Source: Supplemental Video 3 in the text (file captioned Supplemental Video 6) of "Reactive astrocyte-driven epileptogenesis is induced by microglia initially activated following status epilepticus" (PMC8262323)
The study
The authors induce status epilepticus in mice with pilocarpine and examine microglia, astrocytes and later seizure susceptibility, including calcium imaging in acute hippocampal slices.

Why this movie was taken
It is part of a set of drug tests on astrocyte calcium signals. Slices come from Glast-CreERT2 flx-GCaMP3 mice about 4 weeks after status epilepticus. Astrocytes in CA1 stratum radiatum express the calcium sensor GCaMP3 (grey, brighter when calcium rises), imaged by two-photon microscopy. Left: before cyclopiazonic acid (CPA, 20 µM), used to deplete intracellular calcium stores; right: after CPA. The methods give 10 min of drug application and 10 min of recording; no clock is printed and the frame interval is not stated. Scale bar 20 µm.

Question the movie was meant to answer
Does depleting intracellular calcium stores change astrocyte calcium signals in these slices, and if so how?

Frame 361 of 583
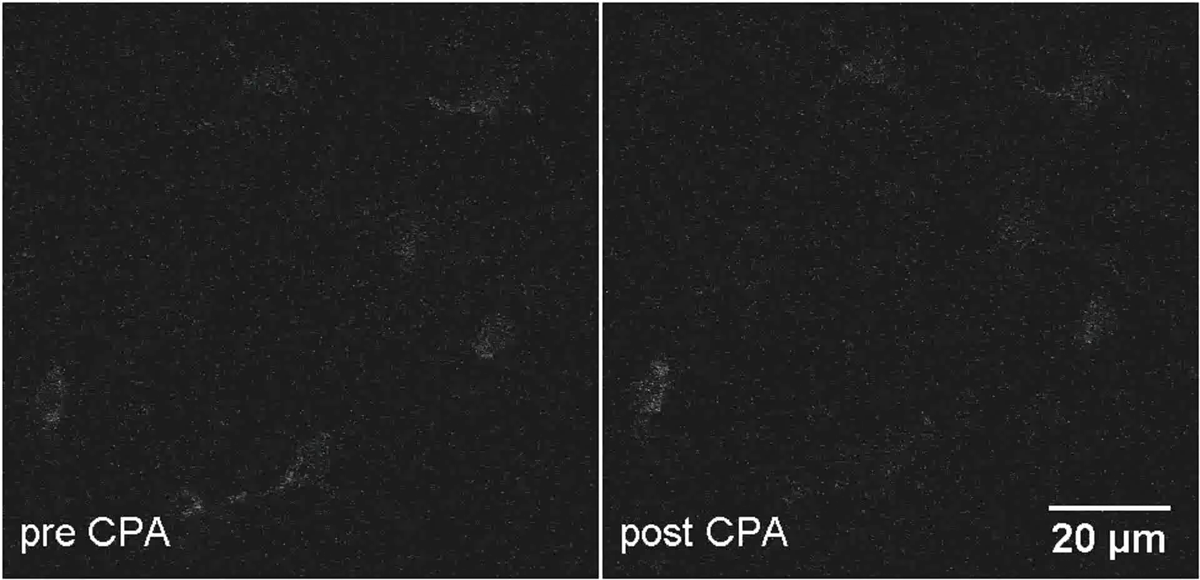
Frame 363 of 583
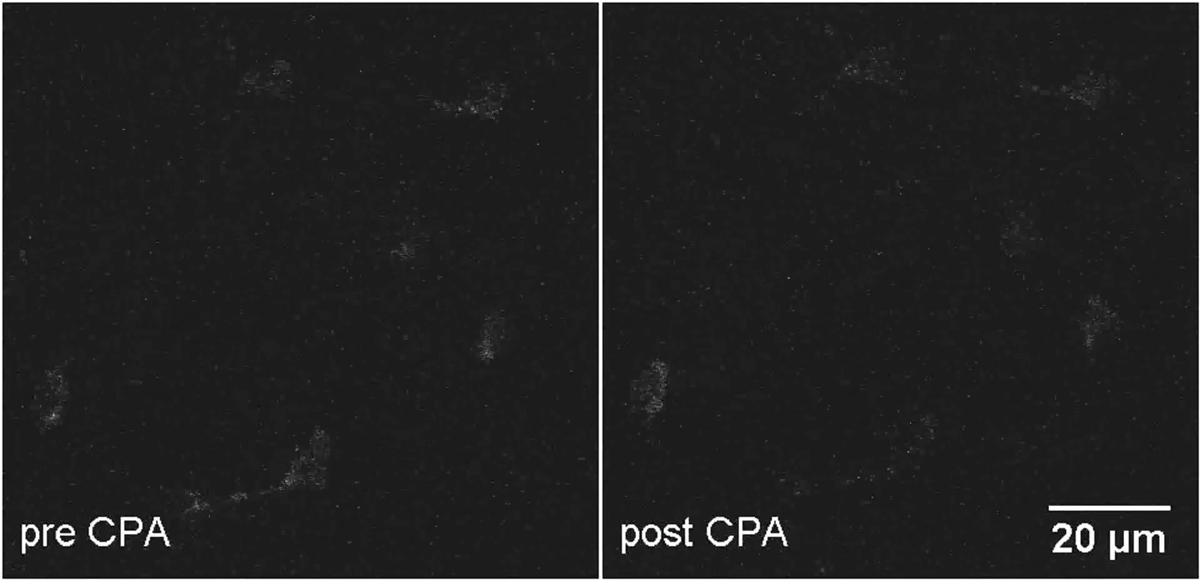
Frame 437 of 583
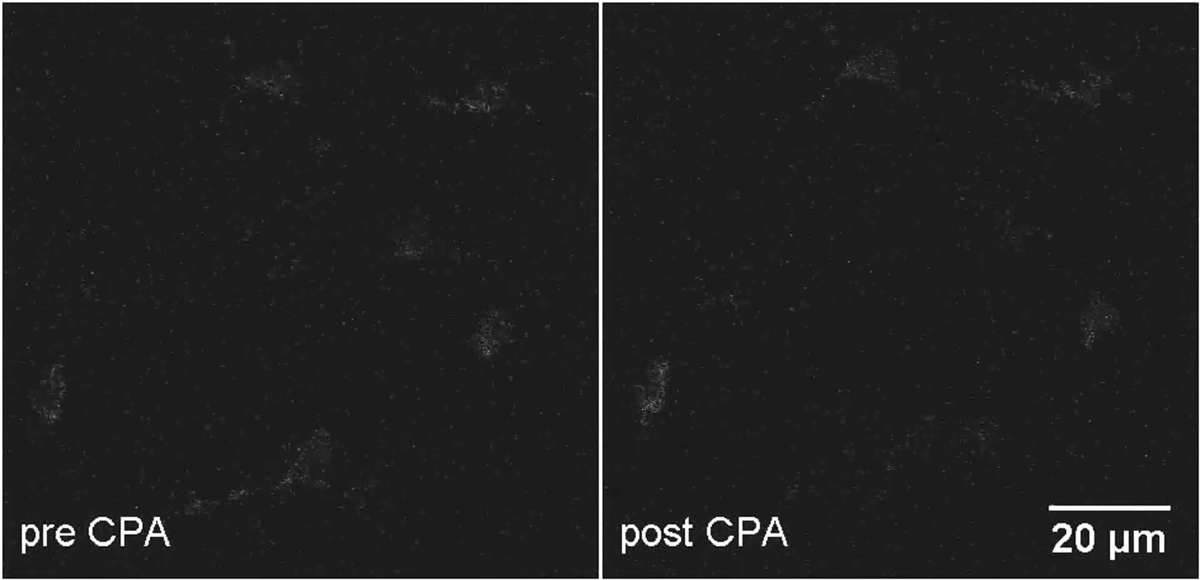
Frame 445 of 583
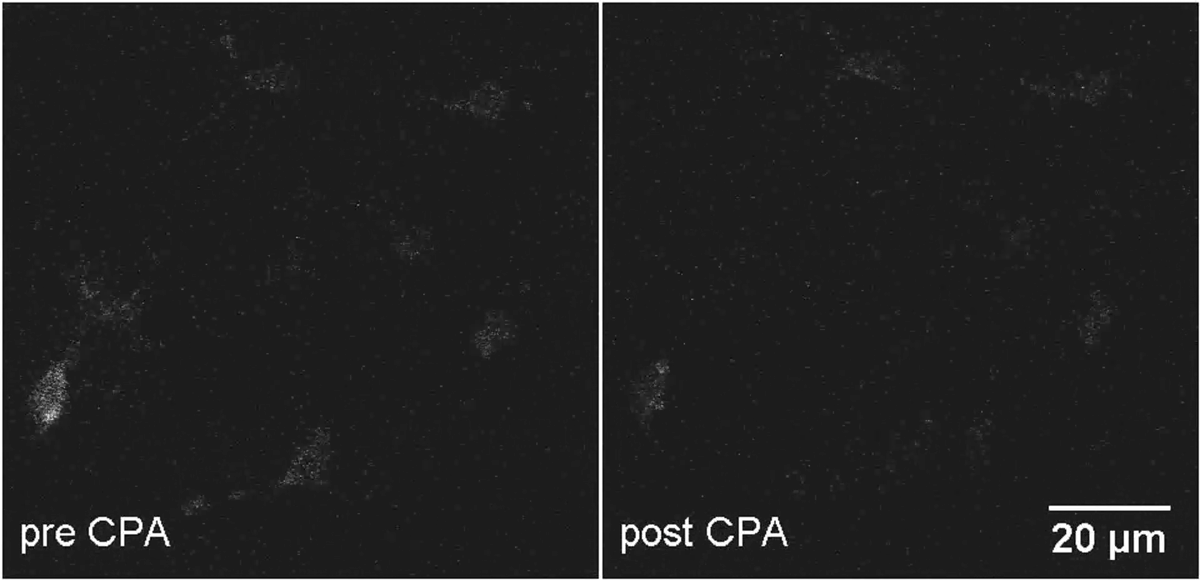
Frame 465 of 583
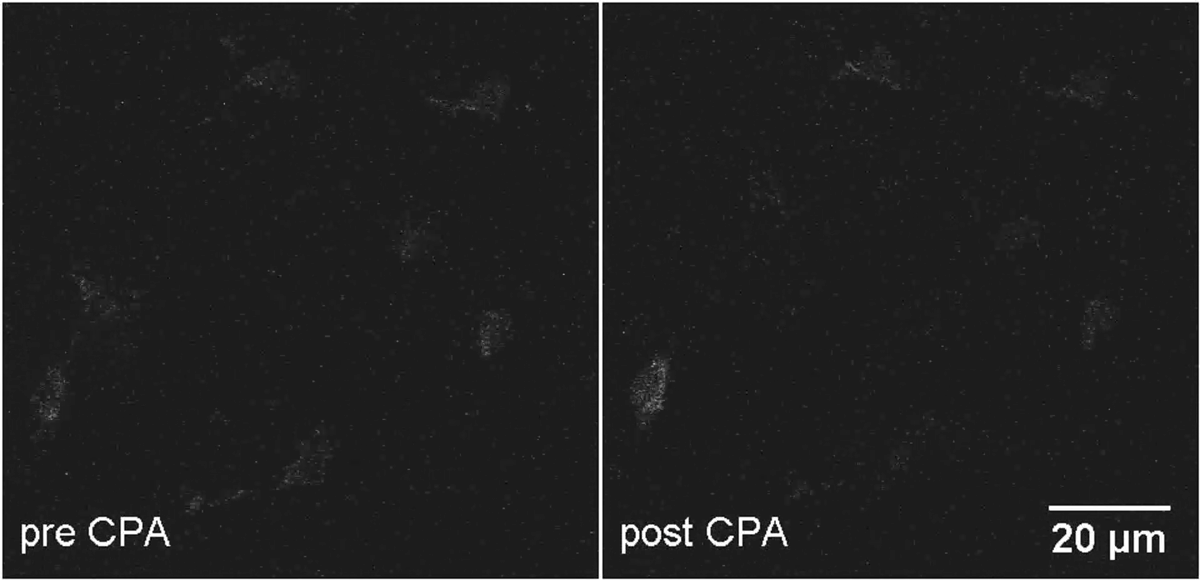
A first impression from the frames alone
A soma still makes slow, reversible calcium rises with SERCA blocked. Seen: after CPA the left-edge soma rises near 316 and again near 465. The second rise builds over about 15 frames and clears by about 508, whereas before CPA this soma rises in two or three frames. Neighbours do not brighten with it, so a general focus shift fits poorly. Established: emptied stores can open store-operated channels, and without SERCA calcium leaves mainly across the plasma membrane. Inference: intermittent entry could drive the rises, or SERCA block is incomplete in this cell. Store-operated entry alone would predict a steady elevation, so the return to baseline twice needs an extra on-off step.

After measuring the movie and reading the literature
Small slow calcium rises survive a store-depleting drug
After a drug meant to empty internal calcium stores, one of six astrocyte cell bodies in one brain slice still made two small, slow, reversible calcium rises; the paper already plots that same cell's trace, and the cause was not tested.

The tests that would settle the mechanism (calcium-free solution, channel blockers, a store sensor, a reference label) are absent, so the cause is untested. What can be checked is whether the rises are real and slow, and whether they are already published.

They are real, in 1 of 6 somata in one slice. Cyclopiazonic acid (CPA) blocks the pump that fills the calcium store. After it, the left-edge soma is steady for 240 frames, then peaks at frames 316 and 464, each nearly doubling its local baseline, and returns. Both peaks survive regression on the five other somata; an earlier bump at 275-292 does not and is dropped. Rim and centre brighten together as in this cell's earlier calcium events. The panel drifts in depth and fading somata could hide late events, so the count may be low.

They are slow: 8 and 11 frames to rise, against 2-3 in nine large events before CPA. Scaling pre-CPA events to the same size and adding post-CPA noise rarely reproduces this (4.5% and 1.2%). Against that, a tenth, small pre-CPA event in the same cell rose over 21 frames, and durations overlap. Slow rises are therefore 2 of 2 after CPA and 1 of 10 before, too few to assign to the drug.

Two mechanisms are nearly level. Residual store release (about 45%) fits partial block: at least three other sites still flash after CPA, and striatal astrocytes keep about a third of their transient rate in thapsigargin (PMC3893197). Membrane entry with poor clearance (about 40%) fits the slow shape; CPA does evoke such entry in olfactory bulb astrocytes (PMC8021869). A side process leads the soma in only one of the two rises, and twice lit with little soma response, so it does not decide between them.

The deciding point for novelty is Figure 2B, row 2, of the source paper. Nine of nine pre-CPA peaks match this soma within one frame, and two small bumps after CPA fall at predicted frames 318 and 467. The authors plot residual amplitudes in Figure 2F,G and claim only reduced amplitude. The trace is about 597 frames long; if it spans ten minutes, one frame is about one second (inference).

No other CPA movie was found to test repetition. One soma in the 2-APB movie has a weak event with slow decay, not clearly slow rise. The finding is real, small, already plotted, and left new only in a kinetic remark based on two events.

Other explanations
(1) Membrane calcium entry (store-operated, TRP or exchanger), intermittent or receptor-driven, with slow clearance because SERCA is blocked: about 40%. For: slow rise and decay that amplitude matching does not explain; rim signal creeps up before the events; CPA does evoke store-operated entry in astrocytes in slices (PMC8021869). Against: no calcium-free or blocker test; return to baseline twice is not what constant entry predicts; this cell had one slow small event before CPA. (2) Focus or motion: about 10%. For: real axial drift, and the 275-292 bump is fully shared with other somata. Against: both main peaks survive the regression, lateral position is smooth, rim and centre both brighten. No reference label, so not excluded. (3) Stressed cell with overload: about 5%. Against: both rises reverse and the outline is stable. (4) Slowness as a small-amplitude or noise effect: tested and unlikely for both events (4.5% and 1.2%), but the null rests on seven events from one cell.

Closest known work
Nearest: PMC8262323 (source; passages and Figure 2 opened) plots this cell and these two bumps. What is left as new is only the kinetic comment, that these two rises are slower than the cell's large pre-CPA events. PMC3893197 (opened, passage read): striatal slice astrocytes keep 34 +/- 8% of spontaneous transient rate in thapsigargin, with raised baseline; same kind of residual signal, but different region, drug and dye, no epilepsy, and no kinetics under thapsigargin in the passage read. PMC8021869 (opened, passages): 20 uM CPA in olfactory bulb slices cuts noradrenaline-evoked astrocyte rises by 95.5% and gives store-operated entry on calcium re-addition; evoked, not spontaneous. PMC6927941 (opened, passages): store-operated channels in slow oscillations of striatal neurons. PMC8533159 (opened by keyword): astrocyte calcium influx review; no match for CPA, thapsigargin or Orai.

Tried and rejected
Repeated frames, encoder jumps, saturation, lateral drift and global brightening do not explain the two main peaks. The 275-292 forerunner was dropped as a separate soma event: it vanishes on regression against neighbours. 'Process-to-soma spread' was withdrawn as a general feature: 1 of 2 secure rises. 'All pre-CPA events of this cell are fast' was withdrawn because of the frame-374 event. 'A comparable slow rise in 2-APB' was narrowed to slow decay. Automatic detections on the fading bottom soma, and traces near a bright speck in the 2-APB movie (483,409), were discarded.

